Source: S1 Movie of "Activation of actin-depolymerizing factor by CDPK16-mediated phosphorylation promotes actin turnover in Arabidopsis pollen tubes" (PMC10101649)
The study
The authors work on Arabidopsis thaliana pollen and ask whether and how a calcium-dependent protein kinase, CDPK16, and the actin-binding protein ADF7 affect the actin cytoskeleton. They compare wild-type pollen tubes with tubes lacking CDPK16.

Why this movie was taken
It is the wild-type reference for that comparison; no mutation or drug is involved. A single living, growing wild-type pollen tube expresses Lifeact-eGFP (from the Lat52 promoter), which decorates actin filaments; it is shown in greyscale, brighter where there is more labelled actin. There is one panel, with the tube tip towards the top. Imaging was by spinning disk confocal with a 60x oil objective, as z-series with 0.7 µm steps; how each z-series was turned into one image is not stated. One frame every 3 s, 200 frames, printed clock 0 to 597 s. Scale bar (white, lower right) 10 µm.

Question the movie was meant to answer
How are actin filaments arranged in a growing wild-type pollen tube, particularly near its tip, and how do they change over time?

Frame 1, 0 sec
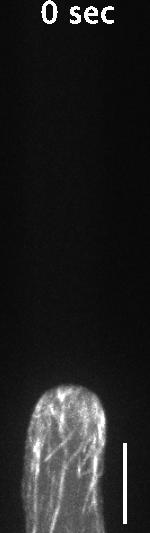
A pollen tube is a single cell that elongates only at its tip, where secretory vesicles deliver new membrane and wall material. Work in other pollen tubes shows that myosins carry organelles and vesicles along long actin cables in the shank, while formins at the apical plasma membrane nucleate finer filaments that help organise vesicles at the tip. These apical filaments must be dismantled as fast as they are built. ADF-family proteins sever and depolymerise actin, and the tip-high calcium gradient is thought to tune such regulators. The study asks whether the calcium-dependent kinase CDPK16 and ADF7 take part in this control, and this wild-type tube sets the normal turnover for comparison.

At time zero, the tube already has a polarised actin array. Lifeact marks dense, fine actin in the dome, with a bright patch at the extreme apex and filaments running backward from the apical cortex. Thicker, probably bundled strands follow the flanks, several oblique filaments cross the subapex, and sparser longitudinal cables fill the shank behind. That arrangement fits membrane-based assembly at the tip feeding into the subapical array, but one frame cannot show filament polarity, turnover or growth. Combined z-slices may also overlay cortical and interior filaments.

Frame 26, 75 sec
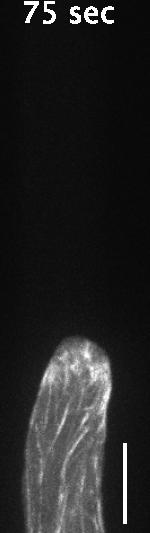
The tube is growing, and its actin array is rebuilt fast enough to stay with the tip. The apex advances about 6 µm in 75 s, slowly for the first 24 s (about 3 µm/min) and then at roughly 5–6 µm/min, while the dome narrows and veers to one side. That shape change suggests wall expansion has become focused on a smaller, slightly off-axis zone, probably through redirected secretion, though no vesicles are labelled here.

The bright apical patch from time zero does not persist: it disperses within about 6 s, another brightens the extreme apex at 24 s, and that one has faded by 30 s. At 75 s dense actin sits mainly at the dome's shoulders, with a few bright spots between them, while nearly longitudinal cables occupy cytoplasm behind the advancing tip. Brief bursts of assembly near the new apex, with severing, depolymerisation and bundling behind it, would explain this. Even images 3 s apart cannot separate these processes from filament sliding, nor show that ADF7 is responsible.

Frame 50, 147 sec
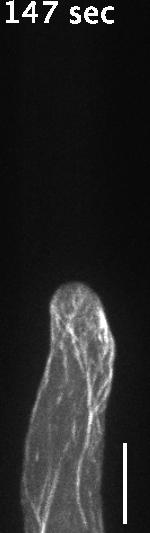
The tube keeps elongating while its actin shifts from a dense subapical fringe to fewer, longer bundles. The apex advances about 7 µm in 72 s, easing from about 6 to 4.5 µm/min. A narrower dome extends beyond a shoulder on one flank, and that shoulder stays almost fixed. Wall expansion has therefore nearly stopped there and is confined to the new apex, which strengthens the idea of focused, off-axis growth.

Short, bright strands line the flanks by 99 s, and by 111 s oblique bundles run from both flanks into the subapex, leaving the extreme apex dim. Several long strands lie side by side at 123 s, and by 135–147 s one prominent cable links the subapex to the shank while other shank cables become sparse. Filaments zippering together, with others severed or depolymerised, could produce this, though sliding or redistribution remains possible. At 147 s fine filaments lie within the dome again, consistent with renewed assembly near the apical membrane.

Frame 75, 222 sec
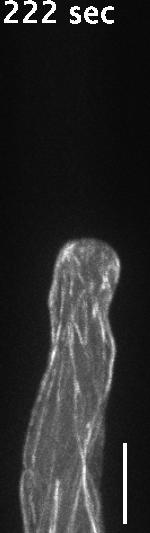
The tube keeps growing while its dome widens and turns back, and its actin bundles prove short-lived. The apex advances about 5.5 µm in 75 s (near 4.4 µm/min) without a pause. The dome broadens and swells toward the flank bearing the old shoulder, leaving a slight neck between them. Wall expansion has probably spread and shifted back to that side.

Oblique bundles cross behind the subapex by 171–186 s, but at 198 s this crossing is gone, and by 210 s many nearly parallel bundles run backward from the dome's base. The drift toward fewer bundles in my last note was therefore temporary.

Inside the dome, actin-rich patches appear at one flank (198 s), the extreme apex (210 s), then the opposite shoulder (222 s). This fits brief, local bursts of assembly at the apical membrane followed by rapid dismantling, although sliding could contribute. A kinked filament at 171 s suggests bending under myosin or streaming forces.

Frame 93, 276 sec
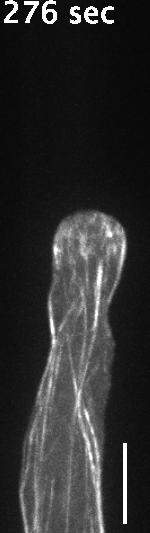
The tube keeps growing but slows, and its actin cables re-route past the old shoulder. The apex advances about 3.5 µm in 54 s, easing from roughly 4.4 to 3.3 µm/min, while the dome widens slightly and its neck sharpens. Wall expansion is probably being spread over a larger apical surface.

A cable follows the bulging shoulder cortex until 240 s. Its junction with the cable from the opposite flank then moves several micrometres tipward, only a thin curved link to the shoulder remains by 258 s, and by 267 s the shoulder is nearly filament-free. Zippering of the two cables under tension would explain this, although severing of the cortical strand could contribute. By 276 s a bright bundle runs directly through the neck.

In the dome, an oblique bundle near the apex at 240 s turns longitudinal by 249 s, then loosens into a diffuse patch that falls behind the advancing apex. Apical filaments thus reorganise within about 10–20 s, by turnover, sliding or both.

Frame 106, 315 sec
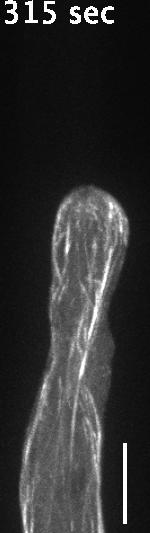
The tube speeds up again, from about 3.5 µm/min near 276 s to roughly 5 µm/min from 300 s, advancing about 3 µm in 39 s. The broad dome becomes tilted at 303–309 s, then more tapered by 315 s, so wall expansion has probably refocused on a smaller apical area.

The dome's actin also reorganises. Diffuse fine filaments fill it until 288 s. A bright spot at the extreme apex at 294 s is followed by a tract along one shoulder at 303 s, then longitudinal strands down both flanks around a dimmer core. Assembly at the apical membrane followed by bundling and backward alignment would explain this, though sliding is possible.

In the neck, the junction between the bundle and the shank's flank cable kinks at 282–285 s and then splits into separate strands. By 288–294 s an interior strand beside the bundle holds the flank cable only by a thin hook; it lets go by 297 s, leaving a free end. The bundle itself still meets the flank cable at 297–300 s. The thickest flank strand then parts from it by 306 s, but thinner strands keep the two linked to 315 s. At 309 s a short hooked strand splays from the bundle. Severing or unzipping at strained points could release individual strands while others hold; neither identifies ADF7.

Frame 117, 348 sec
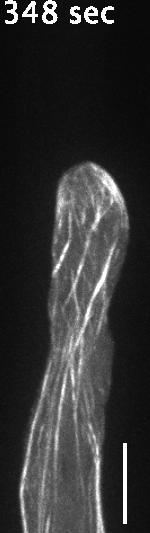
The tube keeps growing at about 5 µm/min, advancing some 3 µm in 33 s, while new apical actin is gathered into bundles and the shank's cables are linked more strongly through the neck. The main neck bundle's forward end stays almost fixed as the apex moves on, so the cables are not simply carried along with the tip.

The dome's actin turns asymmetric. A bright tract persists along one shoulder from 321 s and reaches toward the apex by 348 s, more lasting than earlier patches. Diffuse apical actin at 330 s gains backward-pointing strands by 336 s. One becomes a long oblique bundle by 342 s, and at 348 s two strands merge into it at a Y-shaped junction. This supports apical assembly followed by zippering, although sliding remains possible.

The neck bundle, held to the shank's flank only by thin strands at 315 s, is joined by a thicker flank strand at 327–330 s. By 342–348 s, cables from both flanks and the interior converge there, probably through capture and crosslinking. Thin bent strands reach the old shoulder at 324 and 345 s but are gone within a frame or so, leaving it filament-poor. Even thick shank cables are thus remodelled within tens of seconds.

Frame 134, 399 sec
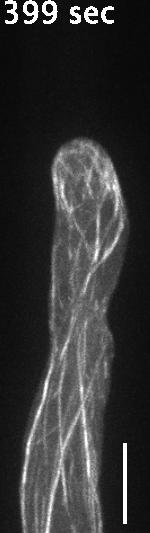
The tube keeps growing but slows to about 3.5 µm/min, advancing roughly 3 µm in 51 s. Its tilted dome becomes rounder and the apex shifts away from the actin-rich shoulder, so wall expansion has probably spread and turned toward the opposite flank.

The shoulder tract peaks at 357 s, then thins and extends backward, its rear end split into strands. By 381–390 s bundles line both flanks around a dimmer core and converge in the subapex. Their junction moves about 2 µm tipward by 399 s as the stem behind it lengthens, as zippering would predict, while fine crossing filaments refill the dome, consistent with renewed assembly near the apical membrane.

Behind the neck, a cable curves along the previously filament-poor shoulder at 372 s. It bends into a sharp zigzag at 375 s, parts at the bend by 378–381 s, and its remnants shorten into pieces that have nearly vanished by 399 s. Sideways pulling or buckling, followed by severing and depolymerisation, would explain this sequence, although detachment or movement between combined z-slices could contribute, and the responsible protein remains unknown.

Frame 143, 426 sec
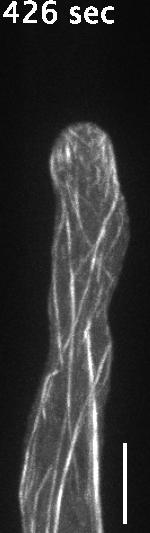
The tube keeps growing at about 4 µm/min, advancing roughly 2 µm in 27 s, while its shank cables are dismantled on one flank and reinforced on the other. The flank cable that continued through the neck dims and frays into strands by 414–420 s. By 426 s it has parted at the neck, leaving a hooked end beside the still-intact forward bundle. Progressive loss of filaments or crosslinks, then severing under tension, would explain this; unzipping is an alternative, and ADF7 is not identified. On the opposite side, a cable thickens from 408 s as fainter neighbours join it, probably by bundling. Short kinked strands enter the old shoulder at 408–414 s, and an oblique cable then reaches it.

In the subapex, the forward bundle straightens by 414–417 s and its curved cortical partner fades by 426 s, consistent with zippering or turnover. The dome's crossing filaments become mostly longitudinal by 408–417 s, then short bright strands gather at one flank while fine filaments persist at the apex, fitting continued local assembly.

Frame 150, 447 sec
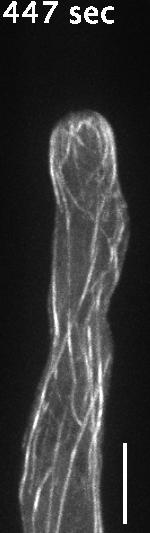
The tube keeps growing at about 4 µm/min, advancing roughly 1.5 µm in 21 s, while it repairs one shank cable and loosens another. The hooked end left at the neck straightens by 432 s and lines up with the forward oblique bundle, and the two form one continuous cable by 444–447 s. The break was therefore brief. Capture and crosslinking would explain the rejoining, though movement between z-slices could make it look abrupt.

The thick opposite cable, reinforced until 432 s, bows at 438–441 s and then separates into thinner strands, probably through loss of crosslinks. Beside it, a hooked strand at 438 s and a hairpin at 441 s each vanish within seconds. Such buckling suggests myosin or streaming forces acting on loose filaments, which are then dismantled or swept away.

In the dome, the short flank strands give way to lateral bundles by 438 s, then to filaments arching beneath the apex around a dim core by 444–447 s. Finer, partly curled strands also spread into the newer bulge that the dome has left forward of the neck, on the same flank as the old shoulder.

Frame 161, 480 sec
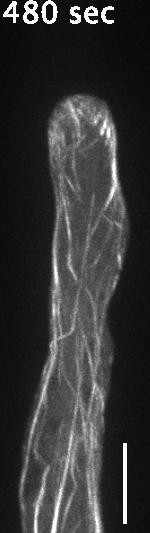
The tube keeps growing at about 4 µm/min, advancing roughly 2 µm in 33 s, while its main forward cable is re-routed from the flank to the shank's interior. This oblique cable joins the flank cable until 468 s, thins by 474 s, and by 480 s reaches it only through a sharply kinked link. Meanwhile, a faint interior cable strengthens and meets it near the neck by 474–480 s. Crosslinking to a new partner as the old junction is unzipped or severed would explain this, with the kink suggesting sideways pull from myosin.

The opposite cable, loosened at 447 s, bundles again and is thickest at 453–462 s, then thins and splays by 480 s. Its bundling is therefore reversible within tens of seconds.

In the dome, the arched filaments become a fine apical fringe by 459–462 s, with little actin just behind it. By 480 s short, bright strands line one shoulder above a cortical tract, consistent with renewed membrane assembly followed by bundling, though sliding could contribute.

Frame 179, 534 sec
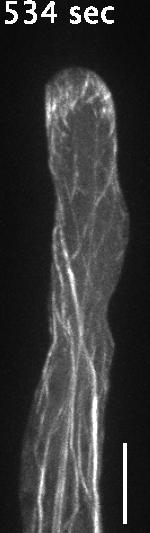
The tube keeps growing at about 3.5 µm/min, advancing roughly 3 µm in 54 s, while it transfers its main shank route from one flank to the other. The kinked link at the neck is gone by 489 s, as expected if the strained junction was severed or unzipped. The flank cable it joined frays into strands by 507–516 s and is largely lost by 534 s. Meanwhile the opposite cable, splayed at 480 s, bundles again by 507 s. A diagonal bundle forms across the neck by 516 s and meets it, probably through capture and crosslinking. Forward of this, an oblique cable crossing from beside the newer bulge straightens, then all but disappears by 519–522 s, and only a faint one has returned by 534 s. That bulge is left filament-poor.

The dome's actin forms a fringe that persists while its strands change. Short shoulder strands are still present at 489 s but have mostly dispersed by 498 s, thick patches flank the apex at 507 s, and filaments arch around a dim core by 525–534 s. Continued assembly near the membrane balanced by removal behind it would explain this stable zone, though sliding could contribute.

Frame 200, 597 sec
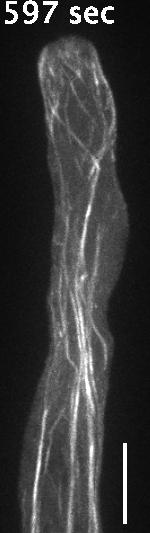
The tube keeps growing at about 3.7 µm/min, advancing nearly 4 µm in 63 s, and its subapical actin condenses into a single cable leading toward the shank. A cable along the flank that bears both bulges extends obliquely across the subapex and is continuous with the shank's cables at 549–558 s, but by 564 s that link has parted and its rear end looks free. A strand from the opposite flank meets it at 564 s and crosses it by 573 s, overshooting without merging; the crossing point slides several micrometres tipward and the overshoot is gone by 579 s. Other strands then join the cable in a Y at 582–588 s. That junction moves about 2.5 µm tipward in the last 9 s, outpacing the apex, while the single stem behind it lengthens, which again fits zippering.

In the shank, the thick cable opens a loop at 564 s, splays by 576 s, rebundles by 588 s and is thinner at 597 s, so its crosslinking is reversible. The frayed opposite cable becomes straight and continuous again but stops short of the neck.

The dome tilts and flattens as its fringe gives way to fine filaments crossing the once-dim core. Thus this wild-type tube sustains growth while its actin is continually rebuilt; the molecules responsible remain unidentified here.

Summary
A pollen tube is one cell that extends only at its tip. In other work, membrane formins build apical actin (PMC6258422), ADFs dismantle actin, and myosins move cargo along shank cables (PMC7744591). Over 597 s this wild-type tube advanced about 43 µm (mean 4.3 µm/min, roughly 3–6), and growth never stopped. The dome repeatedly tilted, narrowed and widened, leaving two bulges about 15 µm apart on one flank that stayed fixed in the wall behind it.

Fine filaments occupied the dome throughout, but their pattern changed within seconds to tens of seconds: an apical patch at 0 s that dispersed by 6 s, a shoulder tract at 321–357 s, arches around a dim core at 444–447 s and 525–534 s, then fine crossing filaments at 597 s. In the subapex, oblique bundles formed, merged and disappeared. Shank cables lasted longer but also frayed, parted and rejoined; one parted at the neck by 426 s and was continuous again by 444–447 s. Assembly at the membrane with bundling and disassembly behind would explain this, though sliding probably contributes.

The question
The movie answers the question partly. Arrangement is clear: fine, dense filaments in the dome, oblique bundles in the subapex, and mostly longitudinal cables in the shank (0, 222, 348, 447 and 597 s). Change is also clear: the apical array is remodelled within seconds yet stays with the advancing tip, whereas shank cables mostly change over tens of seconds.

Mechanism is not resolved. Lifeact does not show filament polarity, images are 3 s apart, and combined z-slices can mimic merging or breakage. Zippering is best supported where a junction moves tipward as the single stem behind it lengthens (390–399 s, 582–597 s). Tipward movement alone is weaker evidence, because an unmerged crossing also slid tipward (564–576 s). The clearest candidate for severing is a cable that bent into a zigzag at 375 s, parted by 381 s and then shrank to fragments. One wild-type tube provides a reference but cannot show what CDPK16 or ADF7 does.

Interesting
1. Apical actin asymmetry may relate to steering. One shoulder held a bright tract at 321–357 s, and by 399 s the apex had shifted away from it. Over the whole movie, however, asymmetry and sideways movement are only loosely related, and neither clearly comes first. Actin might redirect secretion, or merely follow changing shape. Confidence is low. Correlate actin asymmetry with turning across many tubes, imaging a vesicle marker alongside.

2. Bulges left by the dome can become filament-poor (the first at about 255–360 s, the newer one from about 500 s). Cables may tend toward the straightest route, leaving little actin against curved wall. The depletion is moderately certain, and in the first bulge it was transient, with filaments returning at 372–375 s and 408–450 s; the cause is speculative. Test with unprojected z-stacks, myosin mutants and tubes grown in curved channels.

3. Shank bundling is reversible: one cable thickened, loosened and rebundled (408–534 s), while growth continued. Crosslinkers may bind dynamically, with redundant cables maintaining transport. Reversibility is fairly certain, redundancy a guess. Image tagged fimbrin or villin with actin, track organelles, and cut single cables by laser.

